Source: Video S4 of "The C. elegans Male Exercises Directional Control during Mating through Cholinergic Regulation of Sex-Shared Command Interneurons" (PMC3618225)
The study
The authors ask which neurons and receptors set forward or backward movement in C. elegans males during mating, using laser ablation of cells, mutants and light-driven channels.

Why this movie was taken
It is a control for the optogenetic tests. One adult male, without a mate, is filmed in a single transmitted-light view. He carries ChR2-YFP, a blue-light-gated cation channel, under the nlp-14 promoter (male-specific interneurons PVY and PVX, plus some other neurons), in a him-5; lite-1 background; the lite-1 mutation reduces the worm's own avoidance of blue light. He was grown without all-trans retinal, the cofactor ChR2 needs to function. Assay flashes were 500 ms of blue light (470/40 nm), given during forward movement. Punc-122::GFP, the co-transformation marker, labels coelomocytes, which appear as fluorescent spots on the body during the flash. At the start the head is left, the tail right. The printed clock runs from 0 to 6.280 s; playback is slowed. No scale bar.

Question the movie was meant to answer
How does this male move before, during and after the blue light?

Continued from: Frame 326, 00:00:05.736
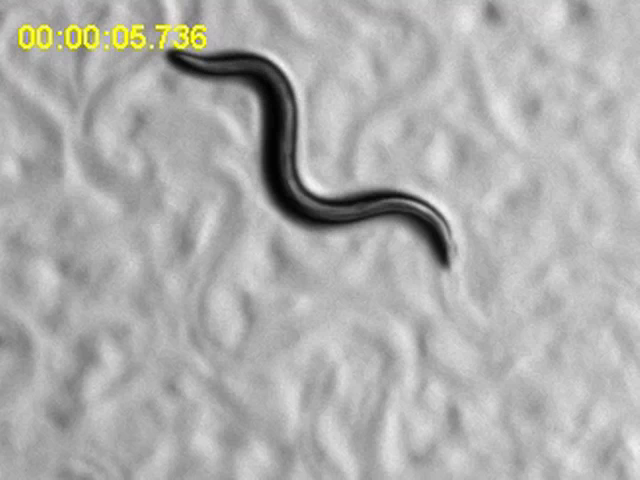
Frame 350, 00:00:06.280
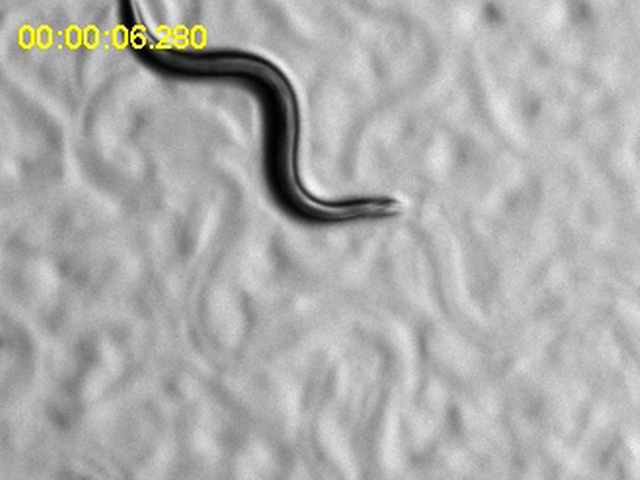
The male crawls forward to the end of the movie, about 0.5 to 0.6 s after the second flash, with no pause or reversal. The large bends stay nearly fixed on the agar, while the rearmost runs off his tail, which straightens into the track ahead and leaves a groove. The tail advances about a fifth of a body length in 0.54 s, close to his faster unlit pace.

The nose movement near 5.736 s was a true switch: after little change until about 5.98 s, the curve deepens and reaches the neck by 6.280 s, though the nose tip has left the view. Head muscle has probably swapped its contracting side.

AVB/B-type drive therefore probably dominated before, during and after both flashes, as expected if ChR2 barely conducts without retinal. The second dark follow-up is shorter than the first, so it excludes a delayed reversal less firmly. This one male cannot show what the nlp-14 cells do when ChR2 works; that needs retinal-fed males.

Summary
A crawling C. elegans male starts each bend at his head and passes it tailward. In other work, AVB and PVC drive B-type motor neurons for this forward wave, while AVA and A-type neurons drive backing. This male crawled forward for the whole 6.28 s, covering about two body lengths. His body slid through bends that stayed almost fixed on the agar, which probably means that AVB/B-type drive dominated.

His nose switched bending side near 0.65, 1.6, 2.4, 3.2, 4.0, 4.9 and 5.65 s, and one bend after another ran off his tail. Blue light, marked by a brighter field and coelomocyte GFP, lasted from about 1.75 to 2.25 s and from about 5.2 to 5.7 s. During both flashes he kept advancing, and the head swing begun before each one continued. He then crawled forward for about 3 s after the first flash and 0.5–0.6 s after the second. This fits ChR2 that barely conducts without retinal, although neuronal activity was not measured.

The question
He moves forward before, during and after the light, without a pause or reversal. For this male, the movie answers clearly. The baseline runs from 0 to about 1.75 s. The frames at 1.872 and 2.174 s show forward travel in the first flash, and those from 2.234 to 5.193 s show no reversal in the dark interval, though stage motion briefly blurs the measurement. The frames at 5.253–5.616 s repeat the result, and those at 5.736–6.280 s show him still advancing.

The study's companion movie (Video S3) gives the contrast: a retinal-fed male with the same transgene starts to back within about 0.1–0.2 s of light in both of his flashes. A response like his would have been obvious here. As a control, the answer is still partial: one animal with two flashes cannot give a reversal rate, and the last follow-up is short.

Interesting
He slows late in both flashes, from about 0.41 to 0.30 and from 0.36 to 0.25 body lengths per second. He also slows to about 0.28 in the dark near 3.8 s, in the same phase: head bent to that side and about to uncurl. The speed dip is therefore probably tied to the undulation, and the flashes happened to fall on it. Confidence is moderate, with one clear unlit dip. Flashes given at other phases, plus sham trials, would separate phase from weak residual light sensitivity.

His head switches come every 0.75–0.9 s after a first half-cycle of about 1.0 s during his slow start, with no consistent difference between sides. Yet his course veers gradually to one side, by about 35° over the movie. Bend timing does not explain the veer; longer tracks with curvature of both head and body could show what does.

His pace roughly doubled near 0.8 s, from 0.20 to 0.38 body lengths per second, with no light. This spontaneous change is larger than any change during the flashes, so direction is a safer readout than speed in this assay.

